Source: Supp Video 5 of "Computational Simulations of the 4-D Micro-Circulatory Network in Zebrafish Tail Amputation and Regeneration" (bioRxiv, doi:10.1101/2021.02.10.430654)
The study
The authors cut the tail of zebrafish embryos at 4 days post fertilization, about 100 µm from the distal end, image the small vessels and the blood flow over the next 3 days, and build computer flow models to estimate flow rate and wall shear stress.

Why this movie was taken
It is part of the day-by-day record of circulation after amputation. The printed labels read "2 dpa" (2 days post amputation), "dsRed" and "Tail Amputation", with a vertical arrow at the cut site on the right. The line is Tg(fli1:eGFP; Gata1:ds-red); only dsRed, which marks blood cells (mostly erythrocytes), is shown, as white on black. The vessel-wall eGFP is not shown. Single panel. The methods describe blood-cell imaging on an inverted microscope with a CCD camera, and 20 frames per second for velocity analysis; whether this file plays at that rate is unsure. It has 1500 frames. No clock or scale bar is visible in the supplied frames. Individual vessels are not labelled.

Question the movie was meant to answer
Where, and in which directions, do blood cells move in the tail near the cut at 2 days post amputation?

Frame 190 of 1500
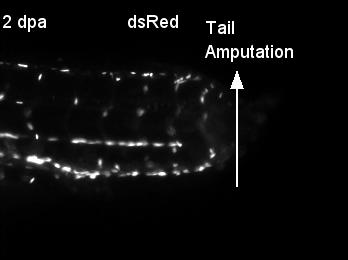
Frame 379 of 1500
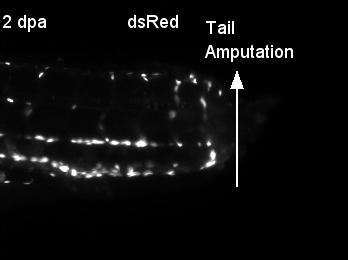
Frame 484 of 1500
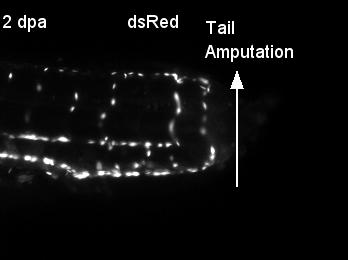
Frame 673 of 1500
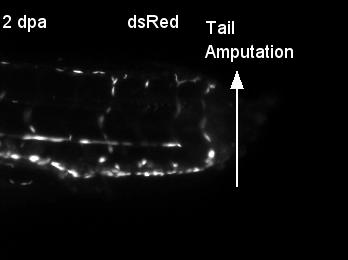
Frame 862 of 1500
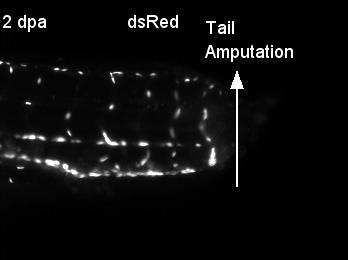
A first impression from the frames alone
A longitudinal mid-flank channel repeatedly carries single blood cells headward. Seen: small, sharp cells lying lengthwise along the body recur at one mid-height level in many sampled frames (172, 190, 214 with two in file, 379, 514, 557, 728, 862, 1113, 1123, 1155, 1241, 1284, 1412). Between 856 and 862, and between 1113 and 1123, the cell shifts headward. The notes mention this once, as a possible small branch. Known: the parachordal line lies at this level and is usually linked to lymphatic precursors with little or no red-cell flow. Inference: either a small blood bypass between intersegmental vessels has a lumen here, or blood has entered a parachordal or lymphatic channel. If it is a response to the cut, it would be a collateral that the usual ladder-shaped flow model omits.

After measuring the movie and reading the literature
Blood cells cross between tail vessels at mid-flank
In one movie of a zebrafish tail two days after cutting, red cells cross headward from one segmental vessel to the next through a small mid-flank channel (32 of 32 tracked crossings), and the three-day movie shows four such channels that the paper does not describe; whether the cut causes them is untested.

What cannot be settled comes first. No uncut fish of matching age, no wall image of this channel and no lymphatic marker are available, so neither its cause nor its vessel type is shown.

What is seen is firm. In the 2 dpa movie one of six gaps between intersegmental vessels (ISVs) is crossed at mid-height by a thin continuous path carrying single red cells. A tracker with no preferred direction counts 32 headward crossings and none tailward; it does find both directions in a mixed vessel. An independent tracker gives 37 and 0. Strips above, below and in other gaps are empty.

The route is partly seen. Thirteen of 32 crossings can be followed back into the lower half of ISV2, nine of them to near the aorta. The other 19 first appear near the junction. None of 29 could be traced from the upper half of ISV2. Only six are followed on up ISV1, and three over the whole route. Overlap with a blurred, descending vessel breaks tracks. I infer arterial supply; onward delivery into ISV1 is likely but thinly documented.

The 3 dpa movie has bridges in four of seven gaps, with 57 headward and no tailward tracks, although one bridge has only three long tracks. The 1 dpa and uncut movies have none in seven gaps each. That sequence fits the cut, but also fits age, and the views differ. If the 2 and 3 dpa fish are the same, only two bridges are new in gaps that were empty a day earlier. An injury-induced collateral is therefore one possibility, at about 25%. Normal late-larval growth is more likely.

A blood-containing lymphatic remains a real rival. A parachordal lymphatic vessel is reported along the horizontal myoseptum by 168 hpf, which matches place and age. Steady one-way flow fed from an ISV makes a blood vessel more likely.

The paper's searched text does not describe these bridges. Figs 1-5 and S1 show segmental vessels linked dorsally, including the 2 and 3 dpa flow models. Fig S2b hints at a side stub at this level without comment. So the modelled ladder is incomplete for the filmed 2 and 3 dpa tails; the effect on flow was not measured.

The nearest experiment I opened, the tail-cut study PMC8971683, returned connections at the cut but no mid-flank bridge. Perfused ISV-to-vein shunts and unperfused ISV cross-branches are known. What remains new is small: headward red-cell flow between neighbouring ISVs at mid-flank in two movies of amputated larvae, a new case of a known kind.

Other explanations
(1) Ordinary ISV seen obliquely: under 3%; the path is near-horizontal and ends on two ISVs. (2) Opposite-side vessel or projection: about 4%; opposite-side cells look blurred, these look sharp, but depth was not measured. (3) Parachordal lymphatic containing red cells: about 10%, raised from my first draft. For: published timing puts a parachordal lymphatic vessel along the horizontal myoseptum by 168 hpf, the place and age of the 3 dpa bridges. Against: regular supply from an ISV and brisk one-way flow. No marker. (4) Collateral formed in response to the cut: about 25%, an origin compatible with the best explanation, untestable here. (5) Compression or repeat artefact: under 1%.

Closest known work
Nearest experiment opened (passages only): PMC8971683, same reporter line and tail cut at 3 dpf; reports raised shear in the last segmental artery, DLAV-DA and DLAV-PCV connections at the cut, no mid-flank ISV-to-ISV bridge in passages returned. Nearest vessel at this place and age: PMC6397306 (opened), parachordal lymphatic vessel along the horizontal myoseptum by 168 hpf; same position, but lymphatic and not said to carry blood. PMC6737902 (opened): perfused transient ISV-to-PCV-sprout shunts in at least 77.5% of future arterial ISVs; extra perfused link, but early and venous. PMC9042226 (opened): lymphatic precursors leave the myoseptum and form the main trunk lymphatics by 5 dpf. PMC11452176 (opened): glucose-induced ectopic ISV sprouts joining neighbours, not perfused; cites Joergens 2015 for horizontal ISV branches (not opened). PMC8205915 (opened): nothing on such bridges in passages returned. Isogai 2001 recalled, not tested. Left as new: headward red-cell flow between neighbouring ISVs at mid-flank in amputated larvae at 2 and 3 dpa, absent from the flow model.

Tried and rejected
Oblique-ISV reading: rejected. Supply from the DLAV down ISV2: 0 of 29 crossings traced from above. First-draft wording that many cells run the whole route was too strong: 3 of 32. First-draft argument that lymphatic timing speaks against a lymphatic was weakened by a check. First-draft statement on which 3 dpa bridges are new was corrected. Results against or weak: the gradient-sign score was near zero in the aorta (0.05) and only -0.27 in 3 dpa bridge 3; ISV2's lower half is mixed, with upward variance only 207 against 150 downward on the sharp path and 240 against 311 on the other; bridge 3 gave only 3 long tracks, and my tracker breaks fast cells in ISVs. A possible bridge at 3 dpa x 255-282 was set aside: no clear direction, printed arrow, part of the tip. Not established: real speeds, depth, fish identity, formation dates. Eleven-odd topics were covered in ten searches of open titles and abstracts, so print coverage is partial.

